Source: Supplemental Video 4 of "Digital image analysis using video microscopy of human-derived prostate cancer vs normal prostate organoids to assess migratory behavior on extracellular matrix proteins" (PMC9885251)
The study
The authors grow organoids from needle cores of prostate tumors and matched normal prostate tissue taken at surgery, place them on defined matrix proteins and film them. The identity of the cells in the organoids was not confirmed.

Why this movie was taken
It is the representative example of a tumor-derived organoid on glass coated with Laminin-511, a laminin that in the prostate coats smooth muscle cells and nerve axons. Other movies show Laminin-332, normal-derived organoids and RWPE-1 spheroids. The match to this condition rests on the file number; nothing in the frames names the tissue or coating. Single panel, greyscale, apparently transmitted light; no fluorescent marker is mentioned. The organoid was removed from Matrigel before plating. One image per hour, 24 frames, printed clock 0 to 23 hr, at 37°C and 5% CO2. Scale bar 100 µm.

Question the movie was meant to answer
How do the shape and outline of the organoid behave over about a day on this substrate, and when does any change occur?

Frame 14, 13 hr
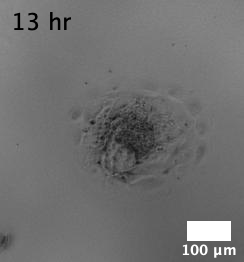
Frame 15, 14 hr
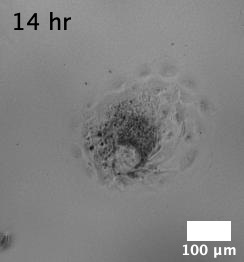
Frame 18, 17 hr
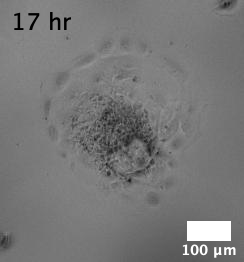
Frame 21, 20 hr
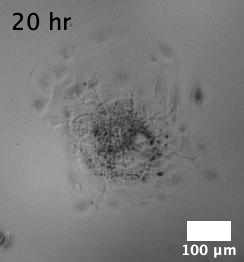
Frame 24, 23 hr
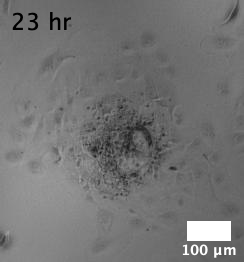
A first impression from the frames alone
Core rotation slows at about the time the ring of rim cells breaks. Seen: a prominent dark granule, if it is the same one each hour, goes from the left flank to below the pocket by 17 hr and then only creeps along the lower right through 23 hr. The continuous bright border behind the upper ovals is present at 14-17 hr and interrupted from 18 hr. The core's texture also turns more slowly by 20 hr. Inference: a closed ring of coupled cells may be needed to sustain the torque, so opening the ring could stop the rotation. The order of the two events is not resolved at one frame per hour, and both could follow from general thinning.

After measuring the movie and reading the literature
Organoid's turning core slows as its rim opens
In one filmed clump of human prostate cells, the granular margin of the core dropped from about 28 to about 10 degrees of turning per hour in the same hour that the outer row of cells visibly opened, but it kept turning and nothing shows that the opening was the cause.

The first reader proposed that a closed ring of rim cells keeps this organoid's core turning. Two tests the idea needs cannot be run here: timing the gap against the slowing within an hour, and cutting the ring. The rim gap itself rests on the eye, because two automatic border measures failed. The coincidence is one event in one organoid, and none of the five other movies repeats it.

The turning is real. Debris stays put and the method recovers synthetic turns. With sectors dropped at random, the granular margin turns at about 28 degrees per hour from 13 to 17 h and about 10 afterwards; a step at 17 h fits better than any other step or a steady decline. The core falls from about 16 to 7, but there a step is only slightly better than a decline, and the rim does not slow at all (12 to 11). A dark granule agrees with the margin, though its identity over 16-17 h is uncertain. A coarser vector method showed no step.

The bright line behind the upper cells looks continuous at 17 h and gapped at 18 h. It was an arc; closure was never visible.

So slowing and opening share an hour. The strict causal reading still fails: the core turned at 8-16 degrees per hour at 9-13 h, before the broad arc, and both core and margin picked up again at 18-20 h with the gap open, adding about 42 degrees of core turning by the end.

Video 3, the other tumor-derived organoid, turned clockwise. Its core slowed at about 13 h and fraying is visible by 15 h, which suggests slowing came first, but one margin interval still gave -22 degrees and the outer sheet meets the frame edge. Videos 2, 5 and 6 showed no comparable rim arc or gave weak fits, and Video 1 could not be measured.

The best account, inferred, is fading collective rotation during spreading: area doubles between 13 and 23 h, and free T84 colonies turn more slowly when larger. Against it, area rises only about 3% in the critical hour and the rim keeps its speed. Decoupling of core from rim is therefore a serious rival.

The source paper's text, Figure 1, Figure S1 and supplementary document report shape, size, area and staining, not rotation. What is left is a single, untested coincidence within a known behaviour.

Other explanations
1. Opening the rim removes torque from the core, about 15%. For: the margin's best step time is the same hour as the gap. Against: the core turned 8-16 deg/h at 9-13 h, before the broad arc of 14-17 h, as fast as or faster than after the gap; speed rose again to 9-16 at 18-20 h with the gap open; the rim measured slower than the margin before the gap, which does not look like a rim dragging the core (early rim intervals uncertain). The needed tests, minute-scale filming and a laser cut, cannot be run here.

2. Core and rim decouple, or the core anchors first and shear then opens the rim, about 20%. For: core and margin slow while the rim does not, and in Video 3 the core is slow at 13-16 h while the outer mass swings from 53 to -42 deg at 14-16 h. Against: order unresolved; the Video 3 outer-mass direction is distorted by the frame edge and later swings back to -12 deg, and one Video 3 margin interval still shows -22.

3. Measurement or identity error, about 5%. For: granule identity, wide ranges before 16 h and the flat vector result. Against: controls recovered and margin and granule agree.

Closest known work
PMC9943890 (opened; passages): freely expanding T84 colonies rotate either way without confinement; angular speed falls with cluster area; a role of boundary cells in starting rotation is not ruled out. Same: spontaneous rotation, slower when larger. Different: colon cells, comparison across colonies, and almost no rotation above about 3000 um2, far smaller than this organoid; no rim break. Its introduction cites a proposal (reference 40, not opened) that a boundary actomyosin cable can drive peripheral rotation.

PMC4686989 (opened; passages): model in which removing confinement turns coherent rotation into scattering. Different: simulation, external boundary.

PMC12442610 (opened; one passage): RAB5A-expressing breast spheroids show persistent coherent rotation and, separately, wetting. Different: no rim break seen in the passage.

Left as new: one prostate-derived organoid in which the margin's slowing falls in the same hour as a visible rim gap. No direct match in checks.

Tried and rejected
Automatic rim continuity, two ways: did not agree with the eye, not used. Local motion vectors: no control, no clear step, counted against. First Video 3 fit: centre locked onto the printed clock, redone. Video 2 fit: mostly low peaks, not interpreted. Video 1 fit: every interval skipped, untested. Stage drift: excluded.

